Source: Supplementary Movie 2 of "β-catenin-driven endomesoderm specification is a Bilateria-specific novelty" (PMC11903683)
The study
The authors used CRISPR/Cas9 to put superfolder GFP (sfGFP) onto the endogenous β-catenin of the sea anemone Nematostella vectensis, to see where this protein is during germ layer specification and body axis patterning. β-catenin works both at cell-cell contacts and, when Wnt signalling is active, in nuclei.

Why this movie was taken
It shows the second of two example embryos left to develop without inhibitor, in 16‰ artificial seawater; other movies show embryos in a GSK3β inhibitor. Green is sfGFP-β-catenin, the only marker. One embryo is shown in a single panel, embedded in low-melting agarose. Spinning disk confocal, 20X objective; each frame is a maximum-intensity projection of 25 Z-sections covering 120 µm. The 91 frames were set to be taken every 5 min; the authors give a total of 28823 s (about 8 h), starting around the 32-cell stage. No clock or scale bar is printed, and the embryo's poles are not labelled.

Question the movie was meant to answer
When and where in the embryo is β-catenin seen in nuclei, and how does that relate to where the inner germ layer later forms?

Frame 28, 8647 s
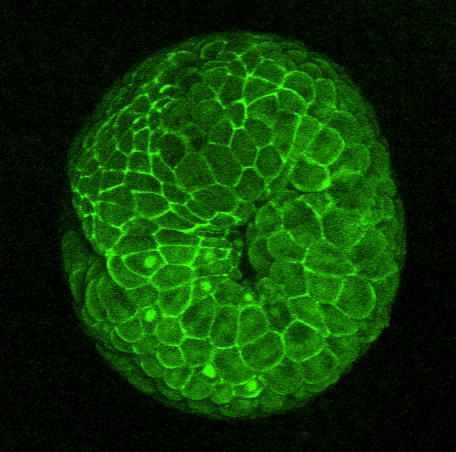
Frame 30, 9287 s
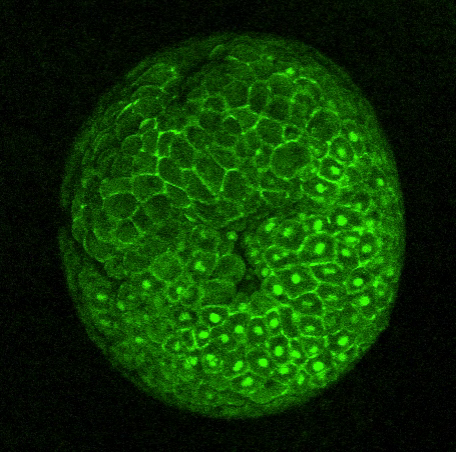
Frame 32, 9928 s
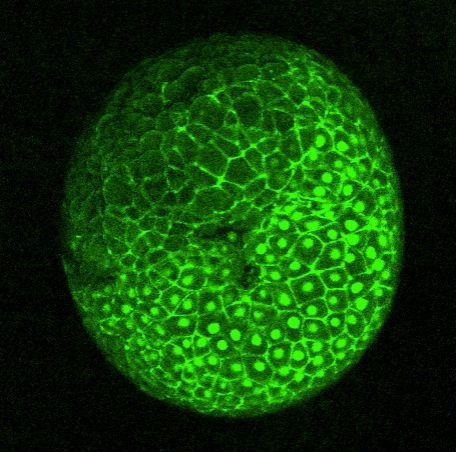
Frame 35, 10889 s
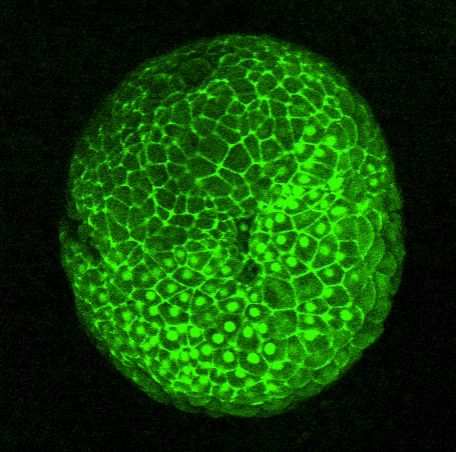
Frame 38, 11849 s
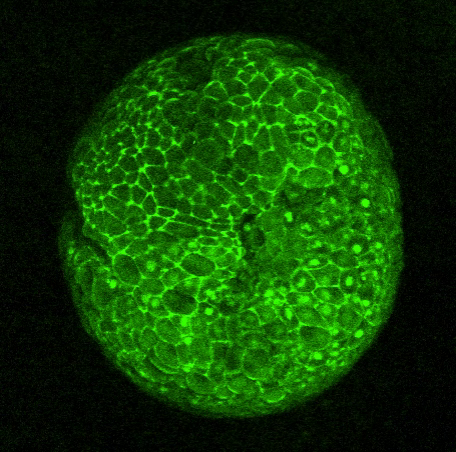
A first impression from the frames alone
The β-catenin border behaves like a mechanical fault line. Seen: the two persistent breaks in the epithelium, the central gap and the outer cleft (open from about frame 28 until about 55), both lie on or next to the nuclear border. Stacked narrow cells run between them around frames 37-39, and positive cells crowd along the other part of the border around frames 32-35. The breaks and distortions are most obvious while the territories are out of phase; the cleft closes after the nuclear difference is gone. Inference: out-of-phase mitotic rounding, or different adhesion in the two territories, concentrates strain at the border. My notes treated these features one by one and did not connect them to a single line.

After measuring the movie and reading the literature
Embryo dents only partly follow the β-catenin border
In two untreated sea anemone embryos, three of six lasting dents or gaps lie next to the border between cells with and without nuclear β-catenin and three lie far from it, and one of two inhibitor-treated embryos folds with no border at all, so the border is not shown to be a mechanical fault line.

The first reader saw two breaks in the cell sheet with squeezed and crowded cells nearby, and proposed that all lie on the border between cells with and without nuclear β-catenin, acting as a mechanical fault. The tests that would show a mechanical cause (3D strain, cutting junctions, unembedded embryos) cannot be run on these movies. The count that can be made is even: 3 of 6 lasting depressions in two untreated embryos lie at the border, and 3 do not.

What is seen: in the main movie the left cleft is 1-5 px and the central gap 5-22 px from a hand-traced border. At frames 30-31 a fold line joins them, and cells there are aligned at frames 28 and 37-39 but not at 45 or 55.

What speaks against a border cause: the gap is a slit by frame 10 and a hole by frames 15-16, around small bodies present from frame 1, before strong nuclear signal. A top pit and a bottom-left groove lie more than 110 px from the border. The pit fades at roughly the same time as the left cleft. In Movie 1 one cleft adjoins the authors' border and one does not. In Movie 4, one of two inhibitor embryos, a larger fold forms at frame 28 where there is no border, between cells in interphase and cells still rounded (by eye). A border is therefore not required for folding; this does not show that it has no effect.

The territories do fall out of phase by about two frames. In frames 25-34 timing fits a gradient across the embryo better than a step at the border; in the next cycle neither fits.

What speaks against my own reading: the phase gradient is about 20% steeper near the border in all three cycles, and cell alignment at frames 37-39 is higher near it. The gap and cleft also stay open through interphase, so rounding alone does not explain them. The automatic fold detector missed the Movie 4 fold, so that comparison rests on sight.

The simplest reading, inferred and about 60% likely, is a loose sheet that dents during cell rounding and smooths later. Border preference is possible at about 15%; chance alone gives 3 of 6 about 10-17% of the time, with features not picked blindly. The paper reports the border and loss of synchrony; I found no mention of clefts, though one shows in Fig. 2. Weak junctions and irregular cleavage are known here (PMC4476184). Interest is low.

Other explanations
1. Border-specific fault line (adhesion or tension differs across it). For: 3 of 6 depressions, the fold line at frames 30-31, the steeper phase gradient and higher coherency near the border. Against: 3 of 6 are 69-126 px away, the gap precedes strong nuclear signal, and 1 of 2 borderless embryos folds. By hand calculation, at 20-25% chance per feature, 3 or more of 6 has probability about 0.10-0.17; features were not blind or independent. About 15%. 
2. Central gap as an early packing defect around small cells or fragments, with the fold growing from it. For: its history from frame 1. Against: it sits at the border later on. About 65% for that one feature, and compatible with the best explanation. 
3. Agarose confinement. For: all embryos are embedded. Against: it does not explain timing. No free embryo was filmed, so it is untested. About 15% as main cause. 
4. Projection artefact. Edge depth and area are unreliable, but cells visibly overlap at the folds. About 3%.

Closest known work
PMC4476184 (opened, passages) is the nearest: Nematostella embryos cleave chaotically and out of synchrony with weak cell junctions. Same: a loose, unsynchronised sheet. Left as new: the position and timing of 6 depressions against the nuclear β-catenin border in two embryos, with no shown cause. 
PMC11903683 (source, opened): same border; no account of gaps found. 
PMC3035026 (opened, passages): buckling of the blastula wall at the animal pole at gastrulation, a later event. 
PMC5964650 (abstract only): Drosophila grooves at compartment borders, suppressed downstream of Wingless. 
PMC5155528 (abstract only): a sea urchin with a wrinkled blastula. 
PMC3867500 (title and abstract opening only): coral embryology. 
From memory, not opened: Fritzenwanker et al. 2007 is said to describe repeated in-and-out folding of the Nematostella blastula; a lead only.

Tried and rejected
Two automatic nucleus detectors marked junction corners and were replaced by hand tracing. Dark-spot detection picked up dim cells and did not flag the obvious Movie 4 fold at frames 28-29, so it failed its positive control and is not used to compare embryos; fixed-window dark areas are used only with inspection by eye, since they also read 100-190 px before frame 15 in the cleft and pit windows. A sharp phase step at the border was not found, though the gradient is somewhat steeper there. My Movie 1 border trace disagreed with the authors' line; I used theirs, which favours the finding. Searches for cell-cycle folding of cnidarian blastulae found no direct open text.

